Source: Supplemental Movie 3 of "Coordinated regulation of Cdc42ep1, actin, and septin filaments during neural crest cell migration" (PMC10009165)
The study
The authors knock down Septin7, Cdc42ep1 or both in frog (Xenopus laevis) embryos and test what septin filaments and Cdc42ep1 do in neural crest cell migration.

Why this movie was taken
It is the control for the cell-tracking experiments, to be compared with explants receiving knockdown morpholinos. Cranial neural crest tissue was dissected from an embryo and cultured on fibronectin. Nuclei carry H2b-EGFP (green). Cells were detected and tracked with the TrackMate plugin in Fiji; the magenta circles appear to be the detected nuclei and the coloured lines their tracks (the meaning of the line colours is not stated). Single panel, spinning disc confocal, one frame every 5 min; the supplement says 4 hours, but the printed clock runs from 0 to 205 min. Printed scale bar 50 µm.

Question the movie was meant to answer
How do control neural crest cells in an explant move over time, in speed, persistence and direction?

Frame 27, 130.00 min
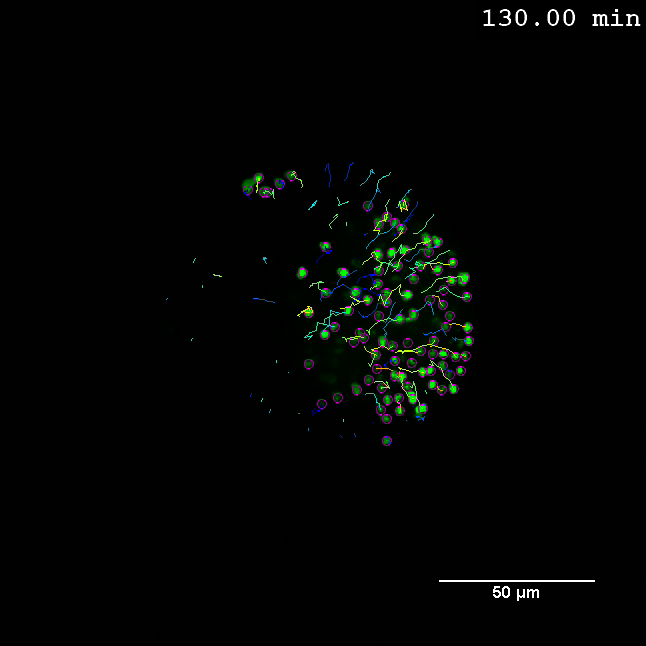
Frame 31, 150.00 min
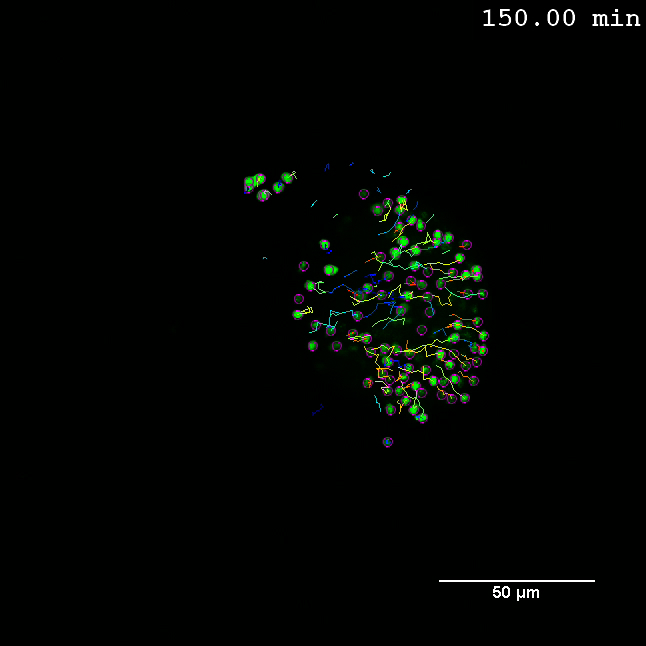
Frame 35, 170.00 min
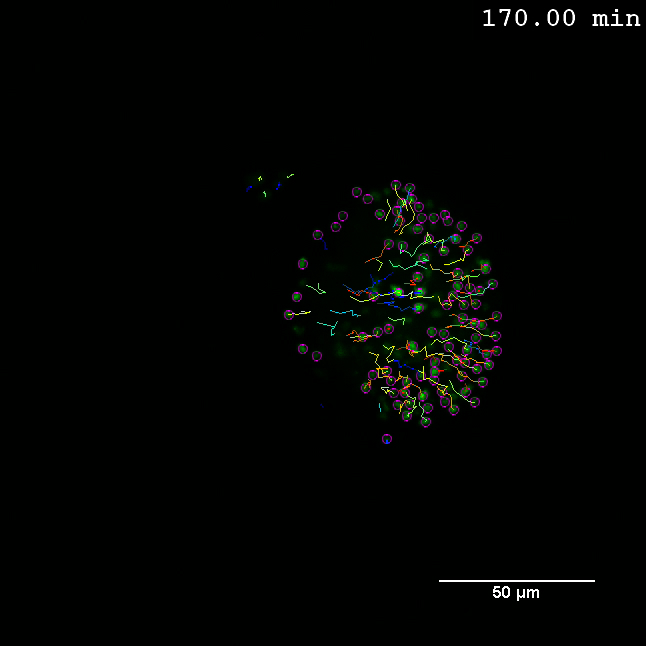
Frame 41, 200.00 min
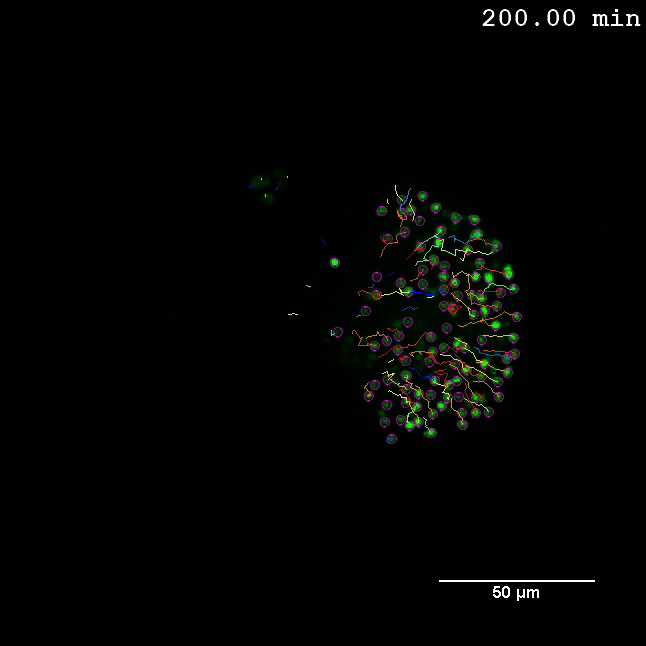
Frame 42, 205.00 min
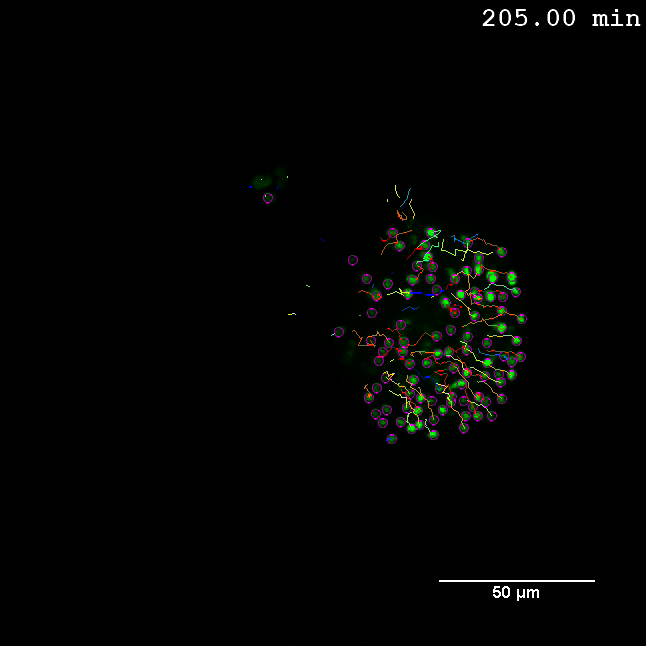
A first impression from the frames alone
A single rim cell seems to creep outward and then snap inward, a one-cell version of the sheet's retractions. Seen: from 175 to 195 min this isolated nucleus moves outward by about one nuclear diameter. It then jumps inward by more than a diameter between 195 and 200 min. A faint nucleus lies on the same line more than another diameter further in at 205 min. Brightness peaks sharply during the first jump. A faint rim nucleus at the same level stood about three diameters further out at 165-170 min and is gone at 175 min, so the cell may have completed two cycles. Inference: slow crawling followed by quick return along one line fits stick-slip adhesion under a tether to the sheet. A sideways path of a sharp object is better evidence for mechanical recoil than the group losses, where cells vanish and focus is a rival. The brief brightening could be the cell rounding or tilting as it lets go. The first cycle is uncertain because a bright double nucleus sat near the 175 min position at 160 min and could be the same object.

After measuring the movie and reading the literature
Trailing nucleus shifts inward once; recoil not shown
At the rear of a migrating frog neural crest explant, one bright object with a blurred partner creeps outward and is then found closer to the group, which may be ordinary rear catch-up, but the movie cannot show a snap, a tether or a repeated cycle.

The tests that would establish recoil cannot be run: frames are 5 min apart, only nuclei are labelled, there is one optical section, and no second control movie exists. The event is one of one.

What is seen is on the left of a control neural crest explant. The group travels right (Figure 5C; edge positions), so this is the rear. From 175 to 195 min a sharp nucleus drifts 12 px outward, about 1.3 marker diameters. At 200 min a bright nucleus lies 12 px inward, and at 205 min a faint one another 18 px inward. The rest of the field did not refocus at 195-200 min.

It is not a single isolated nucleus. A blurred lobe sits on its inner side in five of five frames and is gone at 200 min. Only 0 to 2 of 15 control measurements on other nuclei show as strong a lobe, depending on frame. The pair appears to continue the doublet visible from 145 min. That removes the proposed first cycle: the rim nucleus at 165-170 min coexists with the blurred doublet.

Two readings compete. The inner partner might have come into focus while the outer left; it needs only a 4-5 px step, and one fully focused nucleus can be as bright as the 200 min spot. Against this, the outer site falls to background with no blur, whereas defocus at 165 min did leave blur. I therefore put real inward displacement at about 55%, a switch at 30% and a chance link at 15%. Continuity is inferred. The second step is weakest, because brightness falls sixfold and the whole field is disturbed at 200-205 min. Faint neighbours at the same edge also changed at 195-200 min, so a local change in height remains possible.

Nothing favours an elastic snap over cells simply catching up. Probably the same object was found 14 px further out between 135 and 140 min. Outward-then-inward candidates number 11 against 5 of the reverse in four movies, 2 against 2 in this one, none verified as repeats. The looser search gave more outward than inward jumps in every movie.

The source text, figures and supplement text that I read do not report the event. Contractile rears of neural crest groups are already published (PMC12822358), as is recoil after adhesion ablation (PMC5988567). What is left is one ambiguous, unlabelled example. Raw z-stacks would settle identity; fast membrane and adhesion imaging would be needed for mechanism.

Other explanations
(1) Focus or identity switch within the pair (about 30%). For: the inner part fits at x about 329 at 195 min and needs only 4-5 px to reach 334; doublet members had comparable fitted brightness at 160 min (about 10,000 each, saturated), so one fully focused nucleus explains the peak. Against: the outer nucleus leaves no blur at all, so it must have moved far in height or be stacked on the other. The fit at 195 min is weak (flux 460).
(2) Chance link between different cells (about 15%), most likely at 200-205 min. For: large mutual-nearest links occur in all 4 movies. Against: few cells lie near the site.
(3) Elastic recoil with repeated stick-slip under a tether (about 7%, a subset of the best explanation). Untested: needs membrane and adhesion labels and seconds-scale frames. Against: cycle 1 is refuted; what is probably the same object is found 14 px further OUT between 135 and 140 min, so large steps are not only inward.
(4) Global focus change or stage drift at 195-200 min: rejected. A local height change is not excluded: other faint left-edge nuclei also changed in that interval, (314,290) disappearing and (353,326) no longer found there.

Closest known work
Nearest: PMC12822358 (opened by passages), which describes contractile supracellular actomyosin at the rear of mesenchymal neural crest clusters, moving them by pulses of contraction (citing Shellard 2018, not opened). Same: inward movement at the rear of a neural crest group. Different: cluster level, labelled actomyosin, chemotaxis. Left as new: only one unlabelled nuclear event, cause untested.
PMC5988567 (opened by passages): tension across neural crest contacts and recoil after ablating matrix adhesions in protrusions. Same: recoil in this cell type. Different: membrane label, laser ablation.
PMC3367809 (opened by passages): chain model with contacts broken and re-formed; a simulation.
PMC6863396 (abstract only): rear retraction under membrane-tension control, in matrix-guided cells.

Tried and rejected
My first draft preferred a focus switch (about 50%); the halo control and empty-site measurement went against it, and it is now 30%. Global refocus or drift at 195-200 min: rejected. First stick-slip cycle: rejected. Brightening as proof of rounding: rejected. Enrichment of inward jumps: not shown. Looser search found more outward than inward jumps in all 4 movies (6/2, 11/7, 22/14, 48/29); stricter search 11 out-then-in against 5 in-then-out. Both find the reported event. A second main-movie candidate, (327,338) to (337,331) in the same interval, lies among blurred nuclei and was not counted. Ring template detection missed most circles and was not used.

